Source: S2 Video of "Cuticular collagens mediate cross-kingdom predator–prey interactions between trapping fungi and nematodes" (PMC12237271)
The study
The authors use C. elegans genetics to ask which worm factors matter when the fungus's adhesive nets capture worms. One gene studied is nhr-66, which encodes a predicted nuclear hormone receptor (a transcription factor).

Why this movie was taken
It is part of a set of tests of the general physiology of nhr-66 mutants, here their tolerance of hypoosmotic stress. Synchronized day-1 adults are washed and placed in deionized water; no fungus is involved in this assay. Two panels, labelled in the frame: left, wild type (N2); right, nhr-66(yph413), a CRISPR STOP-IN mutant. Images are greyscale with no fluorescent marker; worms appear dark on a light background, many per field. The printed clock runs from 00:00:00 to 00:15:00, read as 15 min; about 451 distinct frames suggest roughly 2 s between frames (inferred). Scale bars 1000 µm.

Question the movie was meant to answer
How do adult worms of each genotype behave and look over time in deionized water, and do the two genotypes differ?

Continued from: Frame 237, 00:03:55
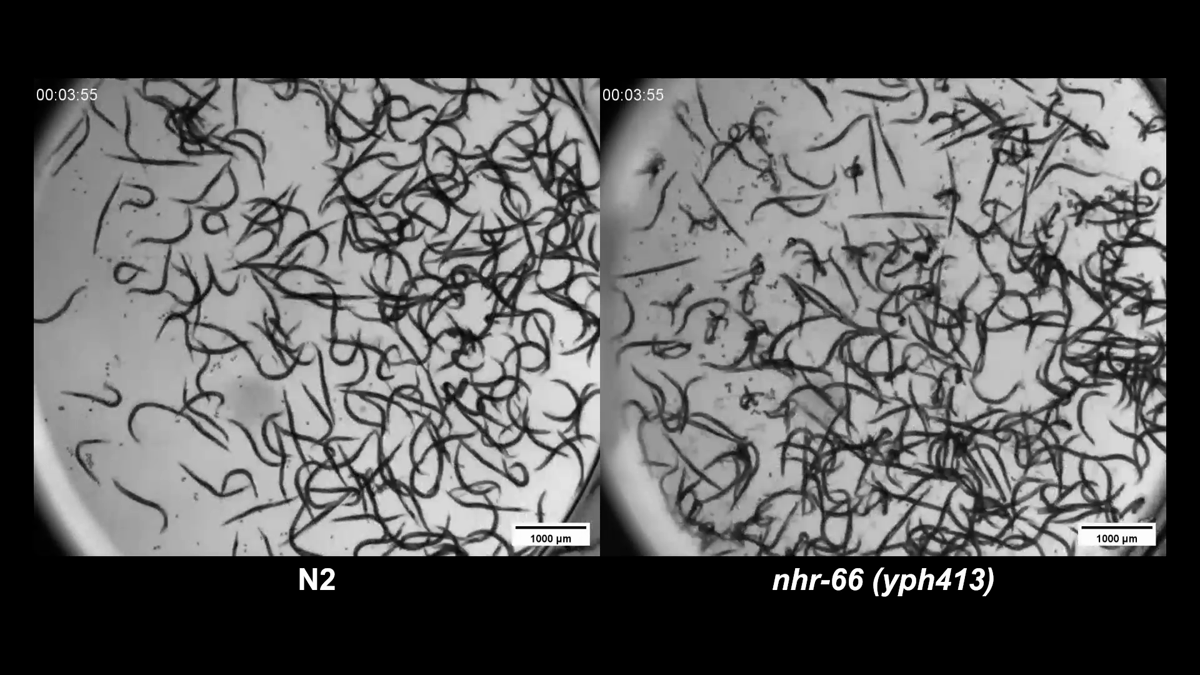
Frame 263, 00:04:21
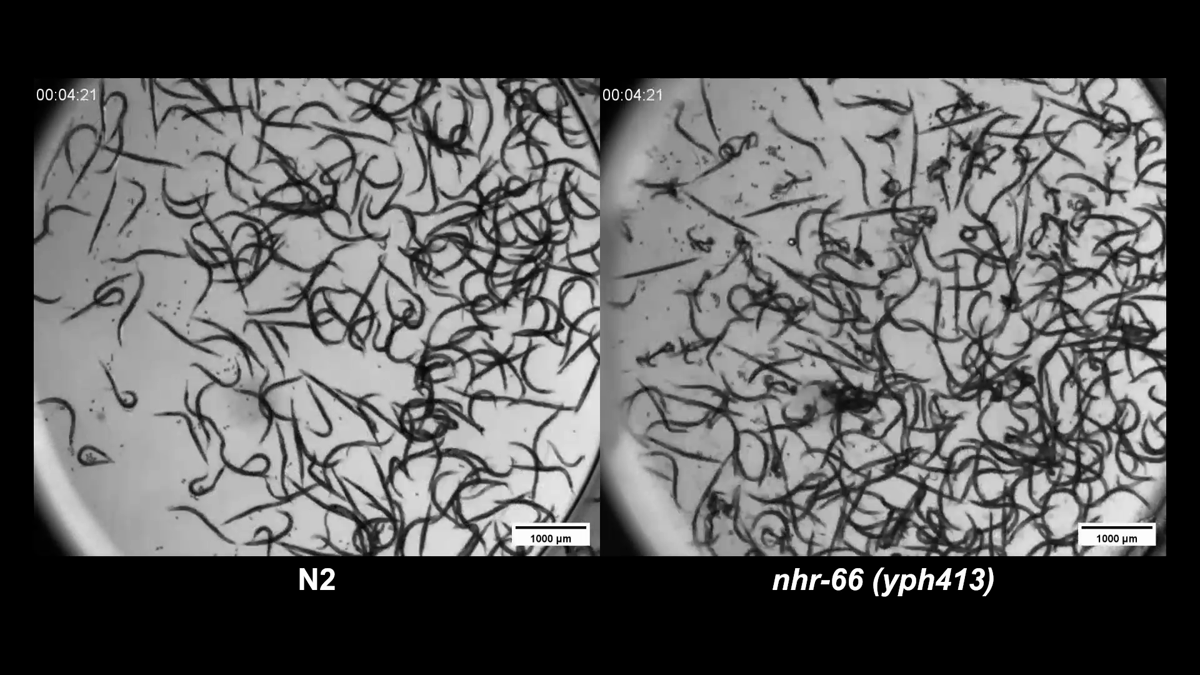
Most worms of both genotypes still swim at 04:21, while collapsed mutants with scattered eggs keep accumulating and wild type remains free of them. At 04:07, curled wild-type worms line up side by side with similar bends, then separate by 04:12. This fits the contact-driven synchrony I raised at 02:00, though chance collisions could also stack them briefly.

The straight mutant near the dish edge keeps its place and angle in every sample to 04:21, nearly three and a half minutes in all, even as another body crosses it. Its width stays near 65 µm. The cuticle seems to carry the rising load without visible stretch, so rigidity is a better sign of high turgor here than bloating.

A wild-type worm at the sparse edge is just as still, closed into a loop from about 04:00 to 04:21, but it curls around the eggs left there. A worm rigid with turgor should resist such tight bending, so it is probably pausing to lay. A second wild-type worm is straight and motionless nearby and resembles the rigid mutants, so stiffening is not peculiar to the mutant; collapse so far is.

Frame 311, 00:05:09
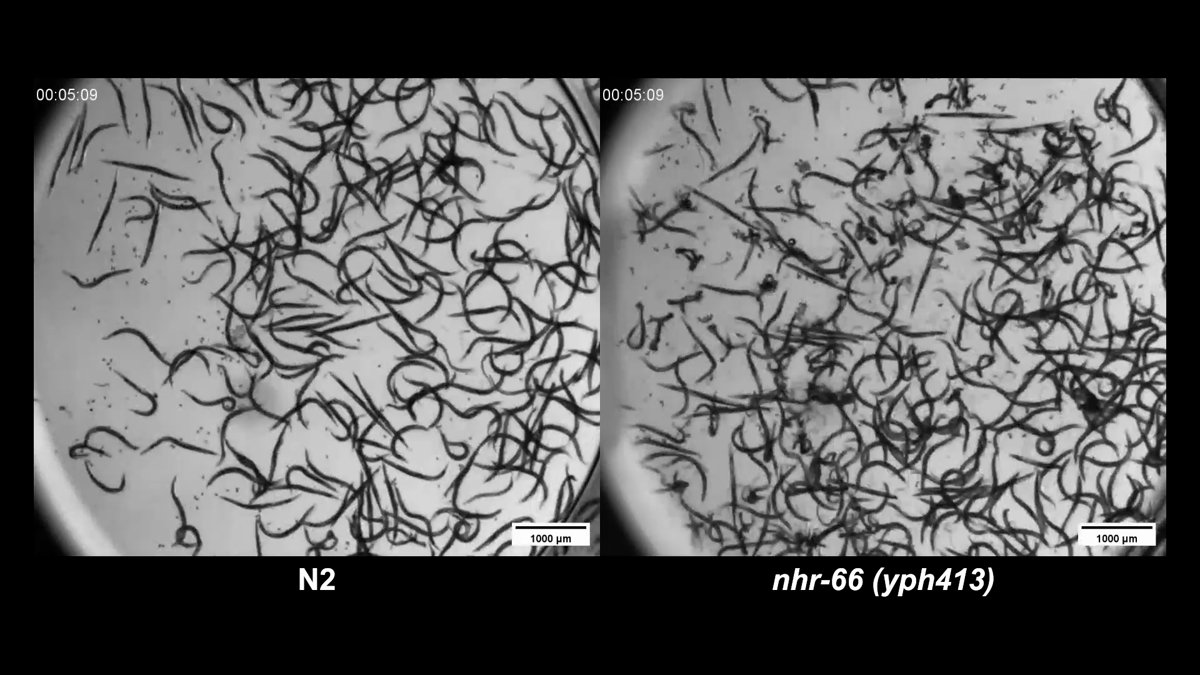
The rigid mutant near the edge now bursts, and wild type suffers its first visible failure. The edge mutant is straight at 04:21; at 04:24 it is a short, bent body with a dark mass at mid-length, and within a minute it is a compact, motionless fold. After about three and a half rigid minutes, so abrupt a collapse is best explained by loss of turgor through a rupture, probably near the vulva, with gut or gonad forming the mass. The hole itself is not resolved.

Among wild type, one of several straight worms in the middle of the dish is replaced at about 04:56 by a folded, dark body, and a dense cluster of eggs appears against it within seconds. The sequence matches the mutants', but some three minutes after theirs began. The straight wild-type worm at the sparse edge remains rigid and intact.

Compact mutants now extend from the bubble toward the near edge and through the upper crowd; most other mutants still bend. Wild-type tangles continue to dissolve within seconds. The looped wild-type worm keeps its curl around its eggs until at least 05:04.

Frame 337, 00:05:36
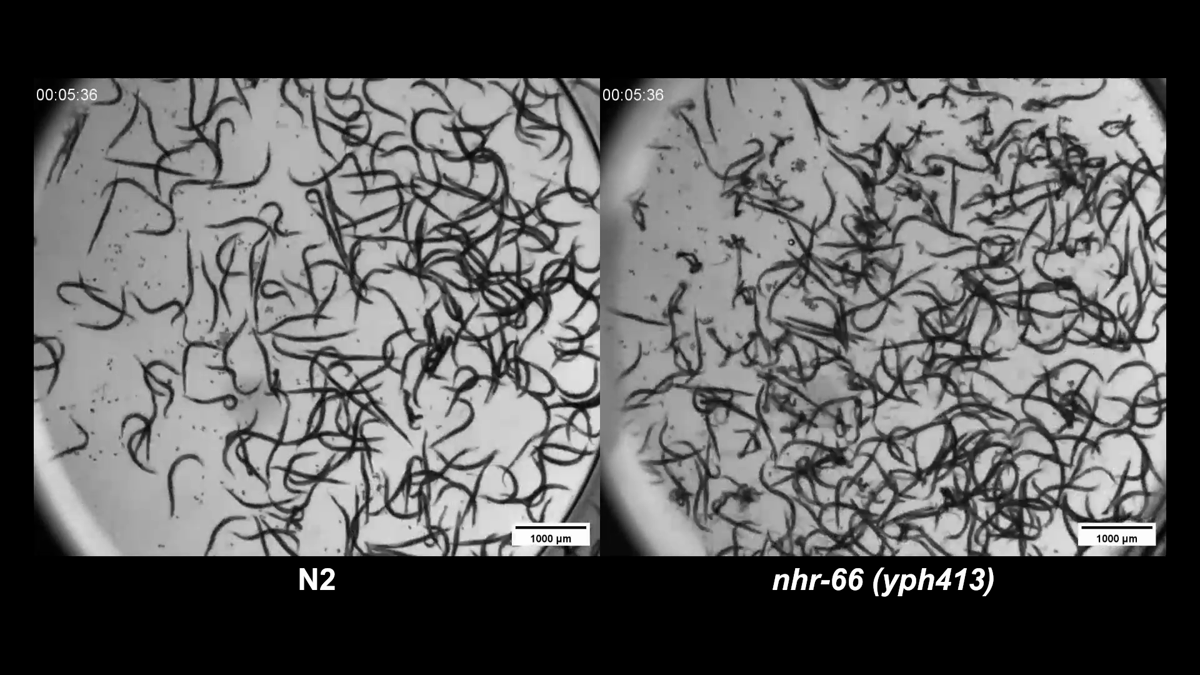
Collapsed mutants persist and do not recover. Compact, kinked bodies lie across the upper crowd and clearer water, and the isolated ones near the dish edge, including the worm that burst at 04:24, keep their shape from about 05:19 to 05:36 while full-length neighbours swim past. Many span half an adult's length or less, as an adult would after losing its turgor and folding.

One isolated mutant in the upper dish may show the stage before rupture. By about 05:32 it lies almost still with a dark local bulge near mid-body and tapered ends. Pressure could be forcing tissue against a weak point, perhaps at the vulva, but the bulge is too small to say what fills it.

Most mutants still form smooth bends, so failure is individual. Wild-type worms remain mobile: a dense knot at 05:27 is gone by 05:31, and other clusters form nearby. The eggs released by the burst wild-type worm stay as a tight cluster. Some straight wild-type worms at the sparse edge still barely move, so immobility alone does not separate the strains; the number of collapsed bodies does.

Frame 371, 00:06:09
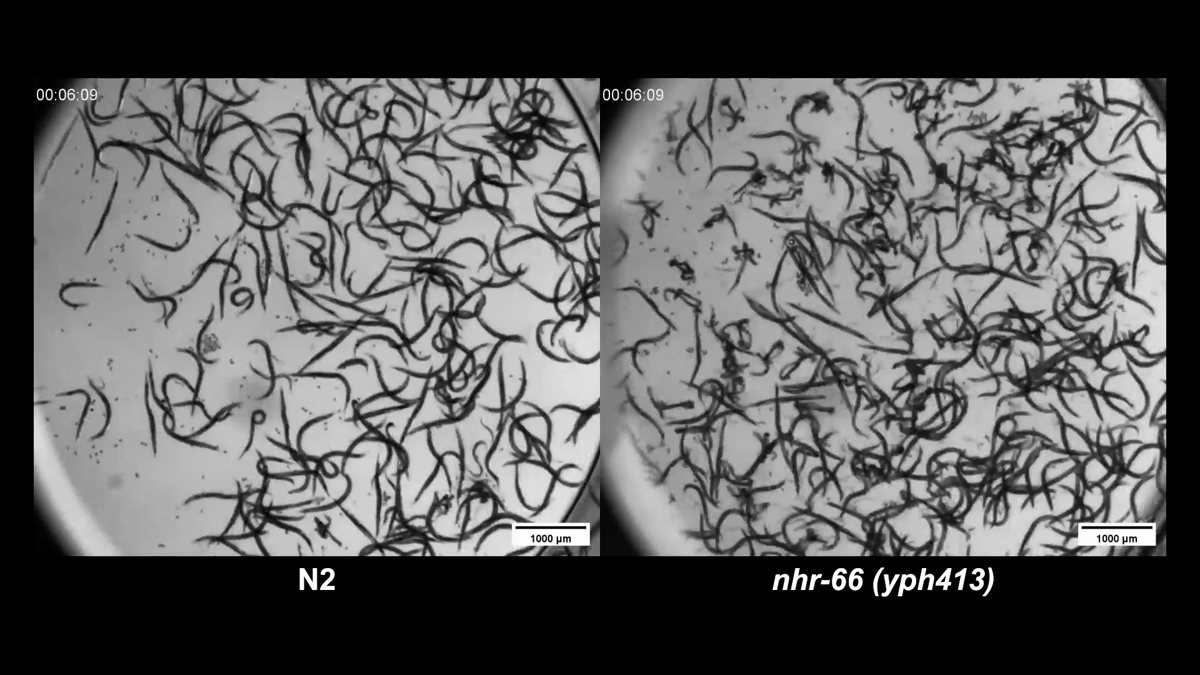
Another mutant bursts in plain view, while most wild-type worms keep bending and pulling free of tangles. The isolated mutant in the upper dish keeps its mid-body bulge in place until 06:02; at 06:04 it is a compact body with a dark, ragged fan and one curved end. The bulge therefore marked where the body wall was about to give way. In other work, worms that fail in distilled water usually eviscerate through the vulva (PMC4874355), which its mid-body position would fit.

Compact, sharply kinked mutants now stretch from the upper crowd into the middle and near side of the dish, yet many full-length mutants still form smooth bends. A small, thin worm among the wild type, probably a larva, bends smoothly from about 05:58 to 06:04. The kinked mutants are thicker and more irregular, so they are not larvae.

Wild type has a few dark compact bodies and some straight, nearly still worms at its sparse edge. Losing NHR-66 therefore appears to make a shared kind of failure earlier and commoner. Weaker cuticle or epidermis, or poorer water excretion, could do this; the movie does not separate them.

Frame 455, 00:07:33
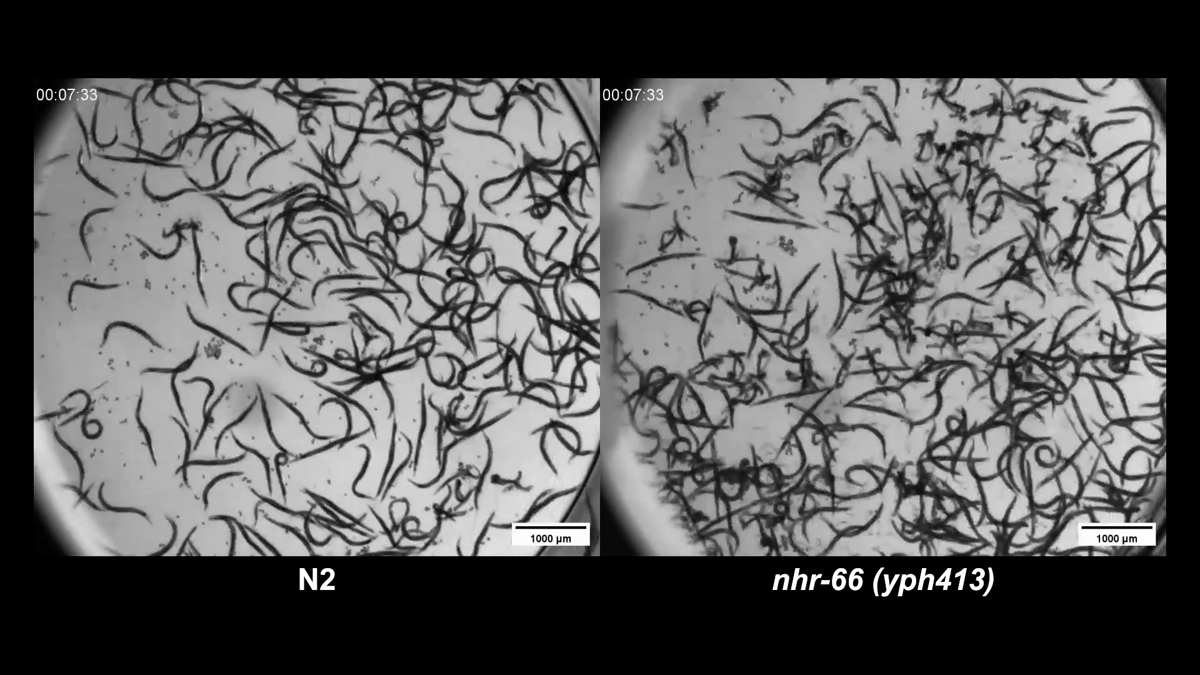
Damage keeps accumulating in the mutants, and wild-type worms now burst too. Compact, kinked or branched mutants grow more prominent in the upper and middle dish, and by 07:06 they form a dense, ragged mass there that remains, with changing shape, at 07:33. Wild-type knots still dissolve between samples: one at 06:24 is gone by 06:37. A mass that loosens more slowly suggests members too weak to pull free, or bodies snagged on extruded tissue, though currents may have gathered them.

The wild-type worm that had lain straight at the sparse edge since about 03:49 is still straight at 06:37 and is a small, dark, star-shaped body at 06:39. It stayed rigid for almost three minutes without measurable widening, as the mutant edge worm did. A second ragged body appears among nearby straight worms at about 06:46. The same sequence of stiffening, sudden rupture and collapse thus runs in both genotypes.

Many mutants still form smooth bends, and most wild-type worms are intact, so sensitivity varies between individuals. Losing NHR-66 probably lowers osmotic tolerance rather than creating a failure unique to mutants.

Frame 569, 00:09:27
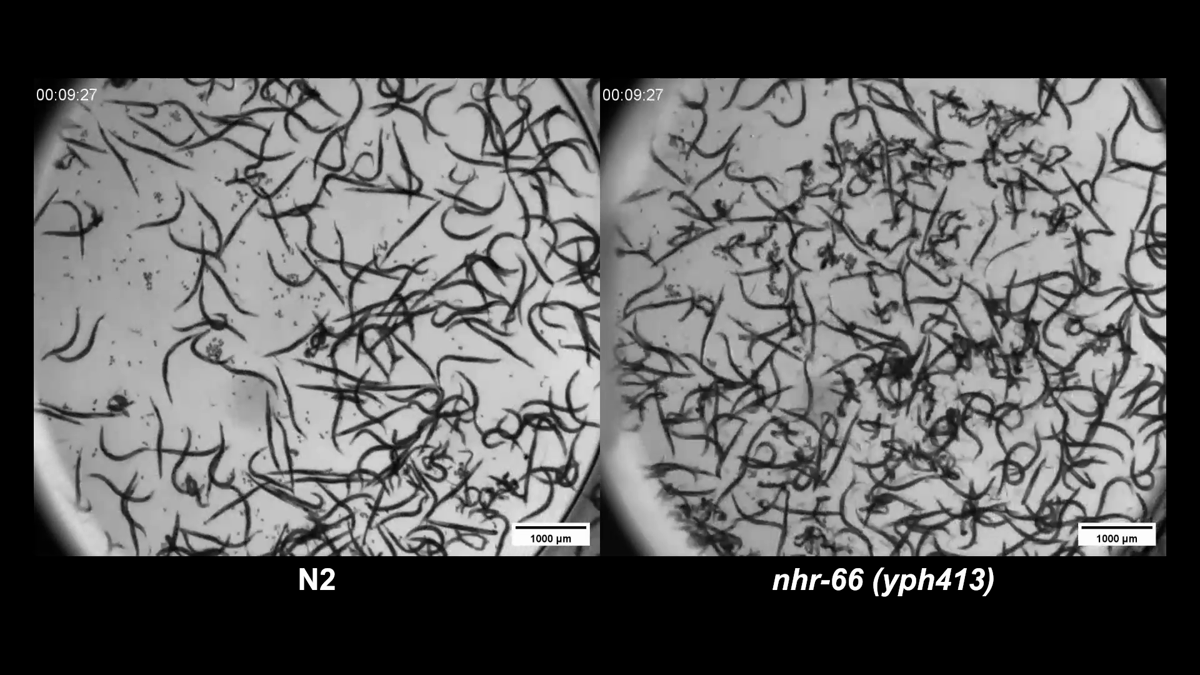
Osmotic load is catching up with wild type, while damage spreads further through the mutants. Wild-type worms made many tight coils and deep bends at 07:33; by 09:27 more are straight, spindle-like or shallow C's. Nearly a third of isolated wild-type adults are now straight, against about a tenth in the first three minutes, and the share of wild-type body area that stays put for half a minute has grown from under a tenth before 05:00 to about a fifth. Water entry that raises turgor would stiffen them this way; weakening muscle drive could look similar. Compact, ragged bodies recur at their sparse edge from 08:12 and lie in the lower crowd, so more wild-type worms have burst.

The mutants slow to a comparable degree, about a sixth of their body area staying put. What sets them apart is collapse: kinked bodies fill much of the upper and middle dish, although smooth C's and loops persist. Their ragged mass had largely spread out by 08:31, so currents probably gathered it and extruded tissue did not bind it firmly.

The same failure thus appears later and less often in wild type, consistent with reduced tolerance without NHR-66.

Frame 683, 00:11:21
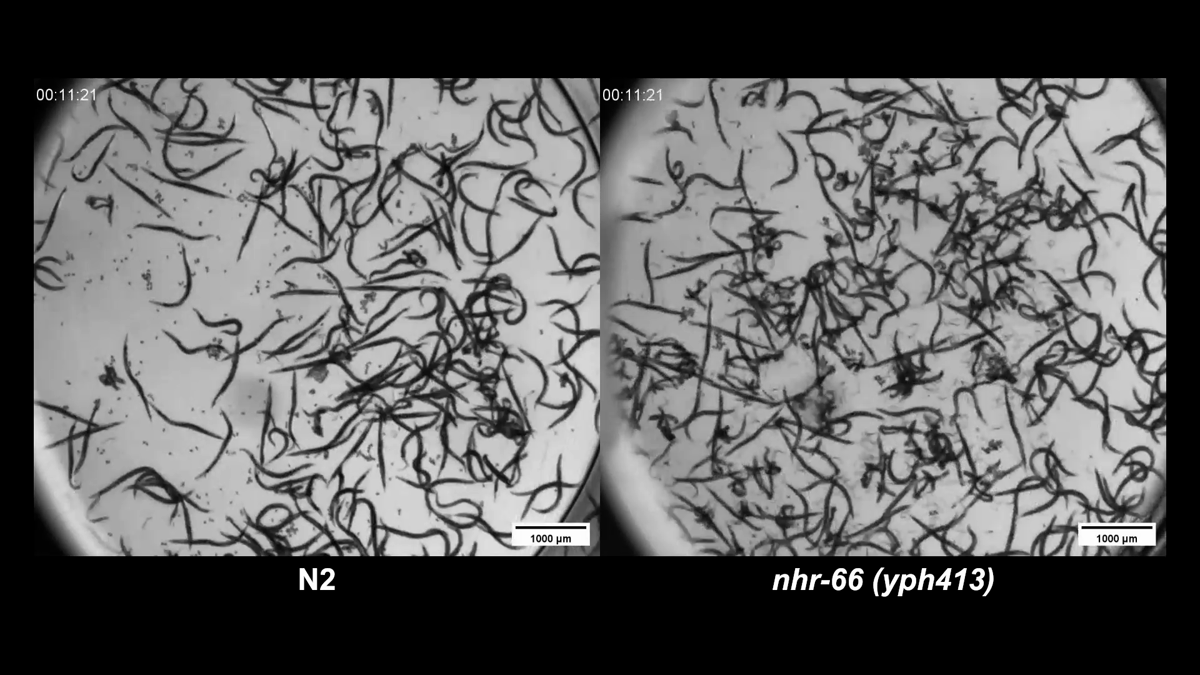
Wild type still holds together better than the mutant, but it goes on losing mobility. Many wild-type worms form deep C's, S's and loops through 11:21, mainly on the crowded side. Others lie straight for tens of seconds in the middle of the dish, and about a fifth of wild-type body area now stays put for half a minute, much as in the mutants. A stack of nearly straight, parallel worms persists from about 10:24 to 10:43, then is pushed apart by 11:03 as other bodies drift in; that disturbance does not show that its members can bend. Compact, ragged bodies collect on the crowded side from 10:24, so more wild-type worms have ruptured.

Kinked mutants shift between samples and end in several dense clusters amid faint, cloudy material, while others still bend smoothly. Gut or gonad contents leaked from burst worms would make such a haze, though stirred debris and larvae could add to it.

Eggs lie around wild type singly and in clusters. Intact worms laid some and ruptured worms spilled others, so egg number alone does not measure rupture.

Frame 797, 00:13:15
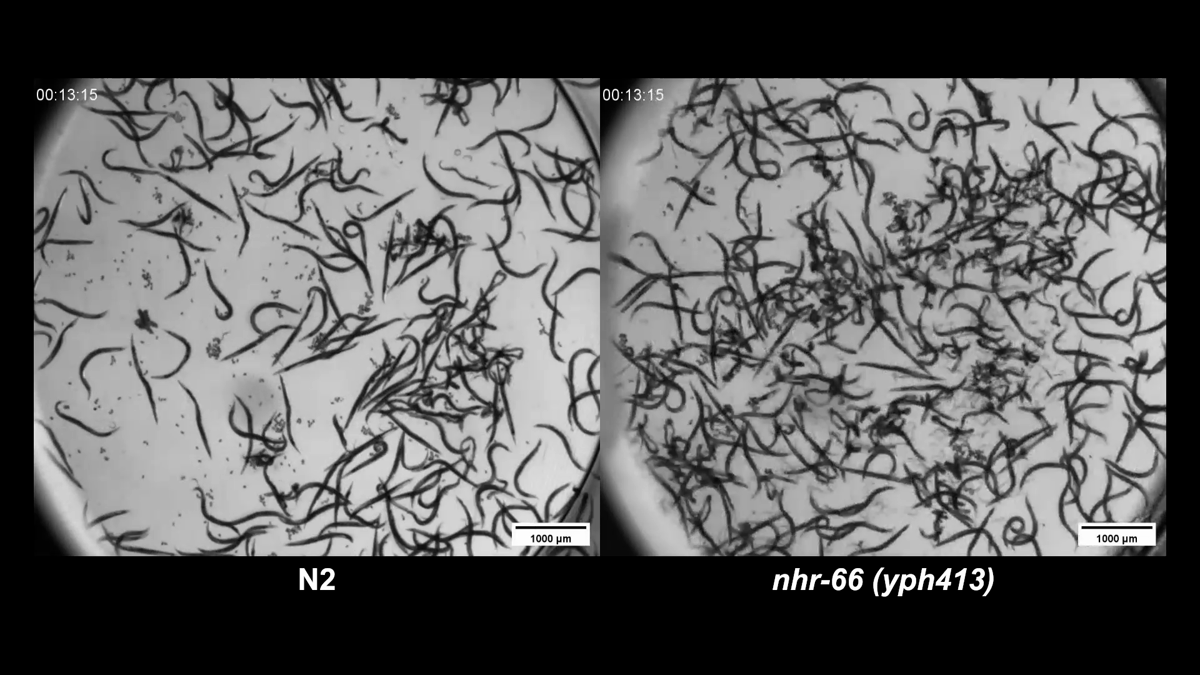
Both genotypes continue to slow, and collapse remains the feature that separates them. In wild type, the body area that stays put for half a minute rises from under a quarter to almost a third, as straight, parallel worms linger in the middle and ragged bodies gather in small groups. Others on the crowded side still coil and uncoil. Water entry is therefore wearing down wild type too, though few of its still worms have visibly burst; egg laying and fatigue could add to the stillness.

At the mutants' far edge, full-length worms keep redrawing C's, S's and rings through 13:15, so their muscles and body wall remain functional. Kinked mutants crowd the middle and upper dish. A dark clump there drifts but stays recognisable past 12:50 and only loosens toward 13:15, so collapsed bodies can stay snagged together for minutes. Active neighbours push them about, which makes the mutants seem less still than they are.

The haze among burst mutants resolves in places into fine, faint strands roughly the size of first-stage larvae; hatched or carried-over larvae and leaked tissue may both contribute. Individual vulnerability, greater without NHR-66, fits better than uniform failure.

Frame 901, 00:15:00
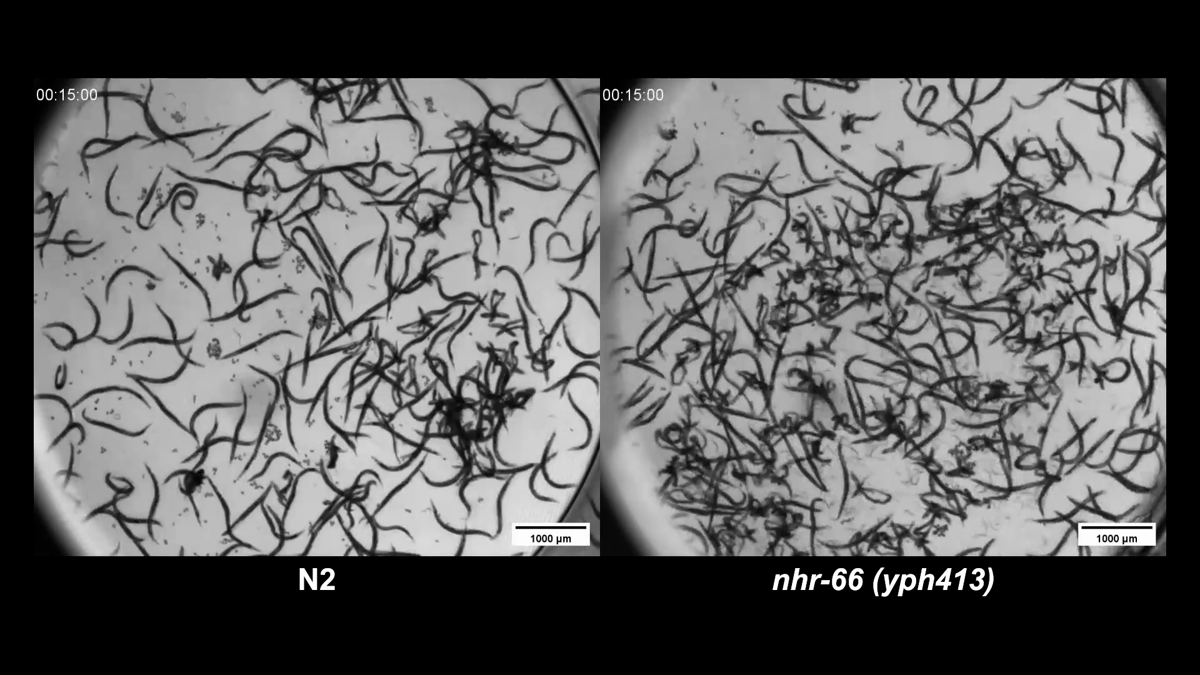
At fifteen minutes many wild-type worms still resist the osmotic load well enough to swim, and far fewer of them than of the mutants lie collapsed. Yet wild type is no longer vigorous. About half of its body area overlaps from one sample to the next, against about a third in the first minute, and over a quarter stays put for half a minute, similar to the mutants. Swimmers redraw C's and S's, while straight worms persist in the middle; the stack of parallel bodies thins out from about 14:07. Two dense wild-type knots form late, by 14:24 and 14:43, and both drift in altered shape to 15:00, so whether their members can pull free is untested. Nearby, short, hairpin-folded wild-type bodies change little except in position and are probably ruptured worms.

Kinked mutants fill the middle and near side, although smooth swimmers persist around them, especially at the edge. With ruptures seen earlier and more often there, this supports lower osmotic tolerance without NHR-66. A weakened barrier, perhaps through altered cuticle collagens, or poor water excretion could explain it; the movie cannot separate these. Stillness does not prove death, and the mutants' denser loading makes an uncounted difference provisional.

